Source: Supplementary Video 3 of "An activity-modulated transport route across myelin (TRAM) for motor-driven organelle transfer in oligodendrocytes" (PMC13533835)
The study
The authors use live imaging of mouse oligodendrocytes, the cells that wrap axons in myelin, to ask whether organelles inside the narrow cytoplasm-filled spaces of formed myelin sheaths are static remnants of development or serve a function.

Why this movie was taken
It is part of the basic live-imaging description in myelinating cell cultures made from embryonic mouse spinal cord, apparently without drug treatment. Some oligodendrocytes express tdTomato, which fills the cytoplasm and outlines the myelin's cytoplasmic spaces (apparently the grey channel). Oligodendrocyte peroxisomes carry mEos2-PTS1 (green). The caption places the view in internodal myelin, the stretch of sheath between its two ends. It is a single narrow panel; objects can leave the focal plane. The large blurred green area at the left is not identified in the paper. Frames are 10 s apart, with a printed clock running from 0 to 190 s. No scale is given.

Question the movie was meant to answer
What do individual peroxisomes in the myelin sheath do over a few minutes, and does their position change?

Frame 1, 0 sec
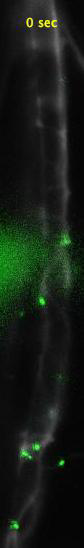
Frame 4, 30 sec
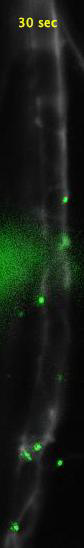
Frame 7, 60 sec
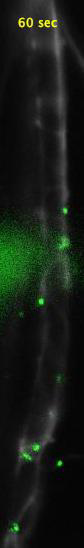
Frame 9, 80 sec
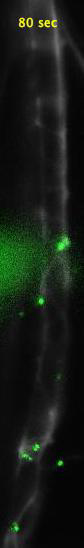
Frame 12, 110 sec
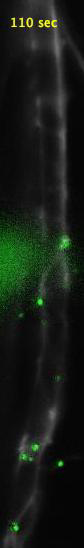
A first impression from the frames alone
One peroxisome makes long one-way runs through formed internodal myelin, pausing and resuming, while nearly all others stay put. Seen: a bright mEos2 punctum advances in large similar steps from 10 to 30 s, nearly stops from 40 to 60 s, and restarts in the same direction by 70 to 80 s. Similar steps follow to about 110 s, then shorter, fainter ones. The strand does not slide and neighbouring peroxisomes only jitter. Inference: directed steps argue against diffusion and bulk flow and favour microtubule motors. This is the clearest evidence in the movie that organelles in mature-looking myelin channels are not all static remnants. The split between one very mobile and many confined peroxisomes suggests a per-organelle switch, such as motor recruitment or tether release. Identity across 70 to 90 s is inferred.

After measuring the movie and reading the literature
One peroxisome travels; its neighbours stay put
In one living myelin sheath, a single peroxisome travels a long way in one direction, stopping and restarting, while the neighbours we measured barely move; the paper itself already describes this track.

The mechanism cannot be tested with these files: there is no movie with microtubules removed, no motor block and no photoconversion. What can be tested is the motion, and it is real, for one peroxisome against seven residents in one 190 s movie.

A bright mEos2 peroxisome is clear on the upper tdTomato strand at 10 s, advances 44 and 35 pixels in successive 10 s intervals, slows at 40 s, moves 1-2 pixels per interval to 60 s, and resumes in the same direction at 22-31 pixels per interval from 80 s, through the junction and past a resident by 110 s. In frames 2-8, 10 and 11 it is the only strong peak away from residents and haze. It then fades, but its positions at 110, 120 and 130 s stand out: 8.2-18.4 units, against 1.7-4.3 in the same stretch in the other 17 frames. It is lost beside a resident at 140 s, reappears at 150 s, and halts from 160 s. The journey continues after the first reader's last frame.

Six residents shift 2-4 pixels in total, comparable with image drift. A seventh shifts about 6-8 pixels as its cluster separates, so not every neighbour merely jitters. A second weak peak at 150 s leaves identity after 130 s less secure. The persistence test (p about 0.002) is optimistic because the track was joined by hand.

Motor transport is the best reading, supported by the paper at population level: nocodazole lowers the motile fraction, though not median distance or speed, and many microtubules resisted it. Purified myelin contains dynein and kinesins. The proposed per-organelle switch is untested; chance motor binding explains one mover equally well.

Similar runs beside static peroxisomes occur in 3 of 5 movies opened: Videos 4, 5 and, by eye, 10. Video 9 showed no long run in the frames viewed; Video 8 was not judged.

It is not new. The Fig. 2b legend describes what is, by citation and times, this track: stalls at 30, 110 and 160 s, loss of focus at 140 s, return at 150 s, most others stationary. The Results report that 16% of myelin peroxisomes move, with pauses. No figure image was available, so this rests on legends and text. A mobile minority is also known in COS-7 cells, about 5%. The finding is confirmed, but it is the point the movie was published to make.

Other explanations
(1) Several peroxisomes moving in and out of focus. For: merging at 80 s, dimming from 110 s, overlap at 140 s, a second weak peak at 150 s. Against: a single strong peak in 9 of 9 frames (2-8, 10, 11), residents remain after it passes. About 5% for the bright part, 15% for the part after 130 s. (2) Drift or a sliding strand. Against: shifts of about 1-2 px versus more than 200 px. Under 1%. (3) Bulk flow carrying an untethered peroxisome. Against: residents on the path do not shift; tethered residents could resist flow, so not excluded. About 3%. (4) Diffusion. Against: ten forward steps of ten, p about 0.002 but with a hand-joined track. About 1%. (5) Cargo in the axon and not in myelin. Against: the reporter is oligodendroglial and the path follows tdTomato. About 1%. Separate rival to the 'switch': all peroxisomes share a small chance of engaging a motor; one mover cannot distinguish these.

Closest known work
PMC13533835 (source, opened): same track, stalls, motile/stationary split and microtubule reading; nothing is left as new except pixel step sizes and the residents' shifts. Outside it, nearest opened: PMC5888202, COS-7 cells, 5.2% of control peroxisomes move in a microtubule-dependent manner, 14% with peroxisome-targeted MIRO1, and it discusses ER tethering versus motor pulling; same minority-mobile split, not myelin. PMC6307868 (opened): in neurons ACBD5 expression lowers the number of motile peroxisomes without changing long-range speed; same tether idea, not myelin. Seen only as search openings: PMC8759595, PMC5294785, PMC2975642. No earlier myelin peroxisome motility paper appeared in the searches of the open collection.

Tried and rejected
Automatic linking mis-joined the mover to the junction resident after 80 s, so the track was joined by hand from background-subtracted peaks. Automatic tracks in Video 5 are mostly fragments; only the early 27 px run was used, checked by eye. A link between pauses and tdTomato brightness: the 40-60 s stop lies in a dim stretch (53-68, against 83-94 higher up), the final stop on a bright spot, so no consistent relation. Growing weak peaks such as (127,36) in late frames look like drift residue on tdTomato structures and were not counted as movers.

